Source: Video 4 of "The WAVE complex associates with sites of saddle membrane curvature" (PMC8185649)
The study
The authors ask how the WAVE complex, a regulator of actin assembly, is arranged at the plasma membrane, and how it relates to membrane shape and to its binding partner IRSp53, which has a curvature-sensing I-BAR domain.

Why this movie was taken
Human umbilical vein endothelial cells (HUVECs) were treated with the Rho kinase inhibitor Y27632 (50 µM, at least 4 h before and throughout imaging) to induce transendothelial cell macroapertures (TEMs), holes that pass right through a cell. Three panels show separate cells, in greyscale, each expressing one EGFP-tagged protein: left, Nap1, a WAVE complex subunit (labelled WAVE complex); middle, full-length IRSp53; right, only the I-BAR domain of IRSp53. Brighter means more tagged protein. No separate membrane marker is shown, and no arrows mark the TEMs. Live spinning-disk confocal, one frame every 5 s; printed clock 00:00 to 04:05 (min:s). Scale bar 10 µm.

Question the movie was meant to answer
Where is each tagged protein in relation to the TEMs, and does this change over time?

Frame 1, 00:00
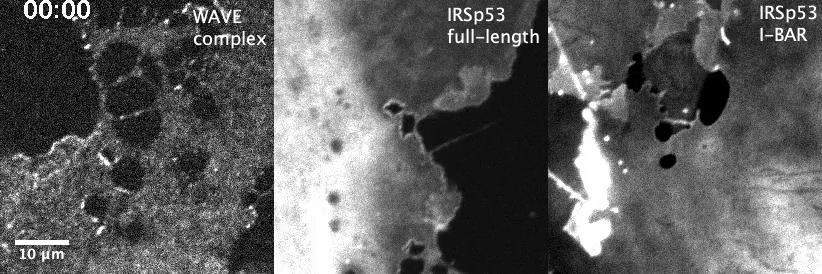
Endothelial cells normally keep their height through Rho kinase-driven myosin II contractility. With Y27632 blocking the kinase, they relax, spread and thin until the upper and lower membranes can meet and fuse, opening a transcellular hole. In earlier work, membrane tension widened such holes, and Arp2/3-driven actin assembly at the rim helped close them. The rim is a saddle: sharply bent from top to bottom surface, and curved the opposite way around the opening. WAVE activates Arp2/3, IRSp53 binds WAVE and Rac, and the I-BAR domain binds curved membrane. Comparing the three tests whether the I-BAR domain alone suffices for rim recruitment.

The cells already contain openings. The WAVE cell has a cluster of dark, rounded TEM-like areas with Nap1 in patches and short arcs at some margins, including the strip between two neighbours, and also along the free edge. Full-length IRSp53 outlines small openings beside the cell border; the dim round spots further inside are not fully dark and may be vacuoles or thin regions. In the I-BAR cell, several openings are as dark as background, with signal on a strand between two but little on much of the largest rim. The saturated mass nearby is probably folded or piled-up membrane. One frame cannot say which holes are opening or closing.

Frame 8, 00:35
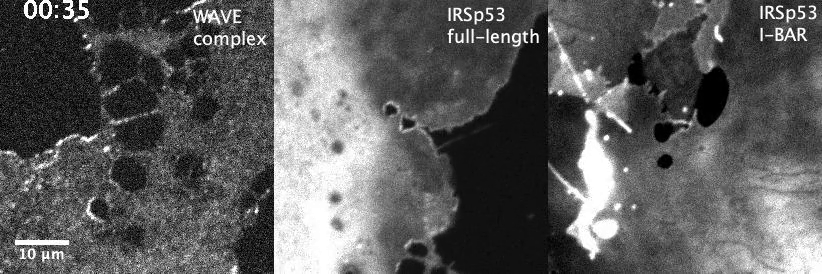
At least one hole in the WAVE cell closes, and WAVE outlasts the gap. A small opening near the free edge carries a Nap1 bar along one margin at 00:00; the gap is lost by about 00:15–00:20, the bar has collapsed into a compact spot by 00:25, and a dimmer spot remains at 00:35. Nearby, scattered Nap1 patches gather into an arc around one side of another shrinking, rounding hole. That side moves inward by about 1 µm while the bare side hardly moves. Probably WAVE is driving Arp2/3-dependent lamellipodium-like growth into the opening, though actin is not shown. Larger holes persist with patchier Nap1.

Full-length IRSp53 stays along the rims of the two upper border openings as both shrink, the larger from about 7 to 3 µm², while the adjacent lamella fills much of the notch beside them. A third opening at the lower border widens, with IRSp53 mainly on its upper margin.

In the I-BAR cell, the small round hole shrinks slightly and the largest widens from about 45 to 51 µm², neither with clear rim enrichment. A bright I-BAR process lengthens by roughly 5 µm, perhaps a tubule or filopodium-like protrusion, so the domain can still label strongly curved membrane elsewhere.

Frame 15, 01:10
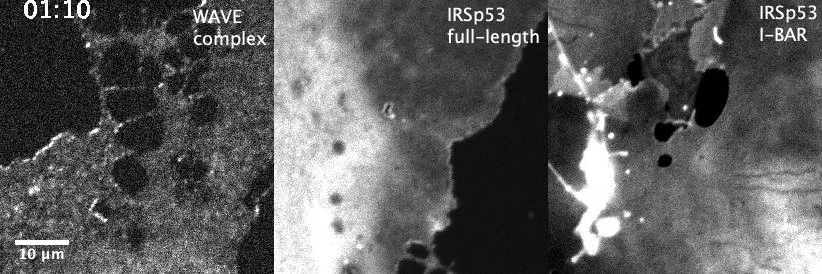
One opening closes and two others keep narrowing, with WAVE or full-length IRSp53 on their edges. In the WAVE cell, the arc-bearing hole shrinks further and its Nap1 arc straightens into two short bars that meet in a V along the same side, while the opposite side stays bare. The cell therefore seems to fill this hole mainly from the WAVE-rich side, probably through branched actin. The larger holes change less and keep patchier Nap1.

Full-length IRSp53 brightens as its lower upper-border opening shuts: the ring tightens at 00:45–00:50, collapses into a bright spot at 00:55, and is largely dispersed by 01:00. The opening above it narrows to a bright-edged slit, too thin to resolve around 01:00–01:05. The adjacent lamella fills the notch beside them. Because they lie on the border, these could be gaps between cells or lobes rather than true TEMs.

In the I-BAR cell, a thin sheet spreads over several small gaps beside the holes. The small round hole shrinks a little and the largest widens slightly, both still without clear rim enrichment. The bright process bends, swings and ends beside the bright mass, which suggests a flexible tubule rather than a stiff, anchored filopodium.

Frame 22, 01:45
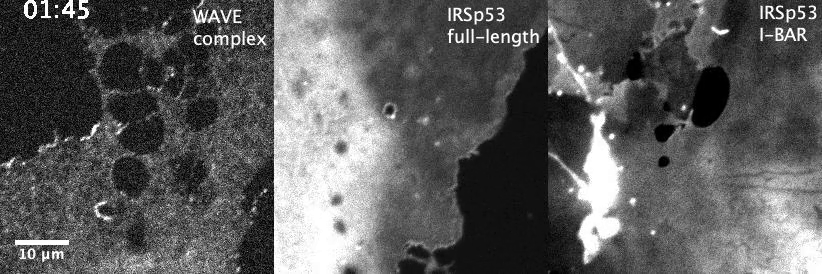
The two narrowed openings now part ways: the one in the WAVE cell keeps closing, while the one in the full-length IRSp53 cell reopens. In the WAVE cell, Nap1's bars break up and rejoin into a C-shaped arc whose mouth faces the bare side, and the strongly depleted area falls from about 5 to 3 µm². The WAVE-lined margin has therefore kept advancing while its Nap1 patches turned over. Among the larger holes, the upper of the middle pair narrows modestly and its neighbour toward the top widens slightly.

The slit in the full-length IRSp53 cell reopens from below resolution to about 1.4 µm², nearly half its area at 00:00, and rounds up, with IRSp53 outlining it as a ring. Rounding suggests rim tension or a contractile rim. IRSp53 thus also marks an opening that is widening. Along the outer edge, the lamella fills the indentation between its lobes by up to about 5 µm.

The I-BAR cell's small round hole loses about a third of its area while the largest grows from about 55 to 62 µm², both without a bright rim. Neither shrinkage nor widening therefore requires visible I-BAR enrichment.

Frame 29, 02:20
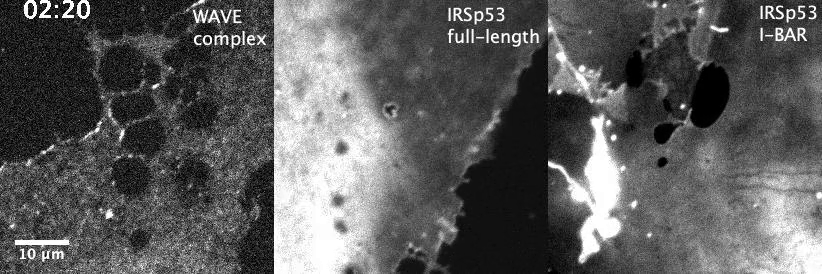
The shrinking hole in the WAVE cell now appears to seal. Its C-shaped Nap1 arc tightens until about 02:05, and by 02:10–02:15 only a compact spot remains with no clear gap, although an opening too small to resolve could persist. The spot lies on the far side of the original hole, as expected if the WAVE-lined margin swept across it, and is still bright at 02:20, so WAVE disperses with some delay, probably as Rac signalling and rim curvature decay. Nap1 also lines the strips between the larger holes more continuously, and the upper of the middle pair narrows modestly.

Full-length IRSp53 still rings its reopened hole, which holds until about 02:15 and then begins to shrink as one side of the rim pushes in. The third opening, at the lower border, collapses and splits in two, with IRSp53 bright on its upper margin. The nearby lamella advances by up to a few micrometres, with IRSp53 in patches at and just behind the edge, perhaps ruffles.

In the I-BAR cell, the largest hole and the small gap above the teardrop-shaped hole widen, while the small round hole shrinks. None gains a continuous bright rim; signal stays mainly on the strand between holes. The I-BAR domain alone therefore does not visibly mark these rims, whether they are expanding or contracting.

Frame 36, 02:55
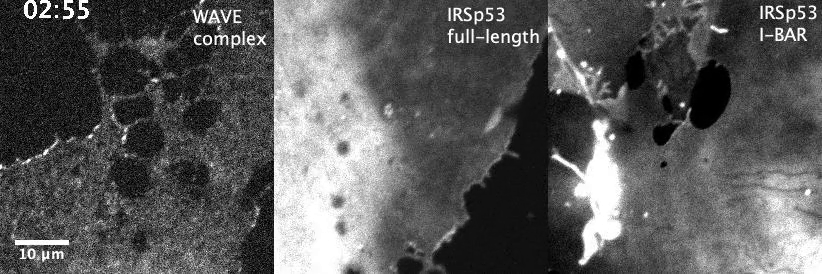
The full-length IRSp53 cell now appears to seal its reopened hole. The IRSp53 ring tightens from about 02:20, the gap drops to the resolution limit by about 02:35, and by 02:55 only spots remain with no gap visible. IRSp53 follows the rim inward but does not yet disperse: the spots stay about as bright as the ring was, so some IRSp53 persists after the rim has apparently been lost. The two remnants of the lower-border opening are still open. The lamella advances several micrometres, leaving an IRSp53-rich streak behind its new edge, perhaps a ruffle or fold, and sends out a thin, 2–3 µm filopodium-like spike.

In the WAVE cell, the Nap1 spot at the sealed hole fades to background over roughly 45 s, consistent with disassembly after closure. The upper of the middle pair, edged by Nap1, loses about a fifth of its area, so WAVE also lines a larger hole that is shrinking.

The I-BAR cell's small round hole shrinks to about 1 µm across while the largest reaches about 70 µm², both still without a bright rim, strengthening the contrast with full-length IRSp53.

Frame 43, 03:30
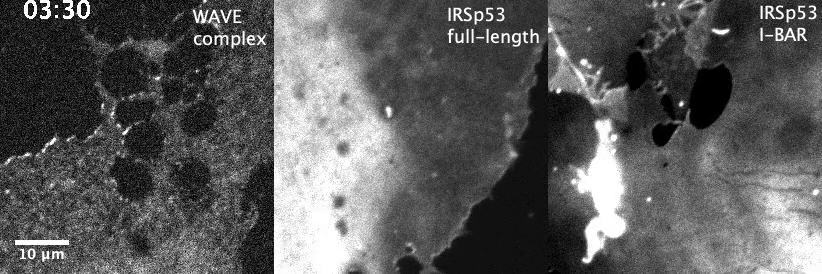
The cells are sealing small openings while several large ones stay open or widen. In the I-BAR cell, the small round hole dwindles to a barely resolved speck without a bright rim, the gap above the teardrop-shaped hole widens, and the largest hole levels off at about 74 µm². A bright I-BAR strand, which had run from the bright mass across the neighbouring dim region since the start, shortens over about 35 s from roughly 7 µm to a stub. It is separate from the process that lengthened on the other side of the mass early on; recoil of a tether or retraction fibre released at its far end is likely.

WAVE stays patterned along particular edges: Nap1 patches link into a broken line along the strips between the upper holes. An irregular dim area beside the lone lower hole rounds up and becomes better defined with little Nap1, possibly an opening or widening TEM, although local thinning could look similar.

The full-length IRSp53 lamella advances, smoothing its edge and absorbing its spike. The streak behind it fades by about 03:10 and new patches form near the edge, consistent with short-lived ruffles. The IRSp53 spots at the sealed hole condense into one punctum brighter than the earlier ring, so it is probably a closure remnant. One of the two lower-border remnants closes by about 03:05 with a faint IRSp53 spot.

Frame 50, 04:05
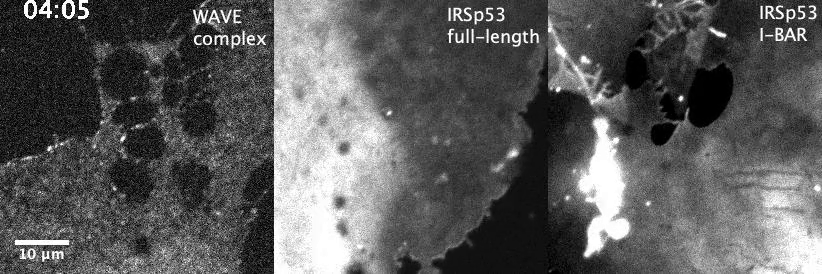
The cells keep remodelling their edges, and another small opening seals while none of the large ones does. In the full-length IRSp53 cell, the last remnant of the lower-border opening tightens within a hook of IRSp53, loses its gap by about 03:45, collapses into a bright spot at 03:50, and has largely lost that signal by 04:05. This repeats the sequence at the upper openings: rim, spot, dispersal. The older internal punctum shrinks and dims after 03:50 but is still present, so IRSp53 can linger for over a minute after closure. The lamella advances past the bright IRSp53 patch at its edge, leaving it as an elongated streak just inside, which again suggests a ruffle or fold.

In the WAVE cell, Nap1 still lines the strips between holes in flickering patches but thins along much of the free edge. A small dark area low in the cell contracts without a clear Nap1 rim, while the broader dim area beside the lone hole stays defined.

The I-BAR cell's tiny hole is no longer distinguishable and probably closed without visible rim enrichment or a bright remnant. The gap between the larger holes widens with a ragged margin, while I-BAR labels a nearby lattice of strands, perhaps retraction fibres. Across these cells, WAVE and full-length IRSp53 mark closing rims; the I-BAR domain alone does not visibly, though untested differences in expression could contribute.

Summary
With Rho kinase inhibited, these endothelial cells probably lack the contractility that keeps them thick. They already carry openings at 00:00; small ones mostly shrink and seal, while large ones narrow, hold or widen. In the WAVE cell, one small opening closes by about 00:20 and its Nap1 spot lingers to about 00:40. A second gathers a Nap1 arc on one side, shrinks progressively as that side advances, and appears sealed by 02:10–02:15; its Nap1 spot then fades. Full-length IRSp53 rims three small border openings. One closes by about 01:00; one narrows to a slit, reopens by 01:45 and appears sealed by 02:55; the third first widens, then splits and seals by about 03:45. In the I-BAR cell, a small round hole shrinks steadily and is lost by about 03:35, while the largest widens from about 45 to 74 µm². The likely mechanism, from other work, is Arp2/3-dependent lamellipodia-like extension into the hole [PMC5490010]. Actin, tension and WAVE activity were not measured, and some border openings may be gaps between cells.

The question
The movie answers partly. WAVE (Nap1) sits on TEM-like rims in arcs and patches. It concentrates on one side of small closing holes (00:35–02:05), gathers to a spot at closure, is gone by about 03:00, and flickers along strips between large holes (02:20–04:05). Full-length IRSp53 outlines its openings while they shrink, and also while one reopens (01:15–01:45); it collapses to a bright spot at closure (00:55, 03:20, 03:50) that disperses within seconds or lingers for over a minute. The I-BAR domain alone shows no continuous rim enrichment on widening or shrinking holes, although it brightens strands and processes nearby. This suggests that the IRSp53 I-BAR domain is insufficient here, unlike that of MIM, whose I-BAR domain is reported to control its recruitment to TEM edges [PMC5490010]. However, one cell per construct, no membrane or TEM marker, and unmatched expression and hole sizes mean that neither this difference nor a role in closure is proven.

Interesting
1. Small openings seal while no large one does. Among large WAVE-cell holes, the one that narrows by roughly 40% gains Nap1 on its edges, while two that widen by about half have little. Local WAVE may tip a rim from widening to narrowing, or both may follow shifts of shared strips. Confidence is moderate for the pattern, low for the cause. Follow many TEMs with membrane and actin markers, varying tension or inhibiting Arp2/3.

2. WAVE and IRSp53 outlast the gap: a Nap1 spot remains for roughly 45 s, and one IRSp53 punctum brightens after apparent closure and is still present over a minute later. Recruitment may follow residual curvature or Rac signalling, or an unresolved pore may remain. Confidence is moderate. Image a Rac sensor with WAVE at super-resolution, with a dye to test for open pores.

3. The best-followed WAVE hole fills from one side: its Nap1-lined margin advances about 2.5–3 µm in two minutes while the bare margin barely moves, and the final spot lies on the far side. This looks more like a local lamellipodium than a purse string, in line with reports that TEMs close without purse-string contraction [PMC5490010]. Confidence is moderate, from one hole. Test whether Nap1-rich rim segments advance faster than bare ones in many TEMs.

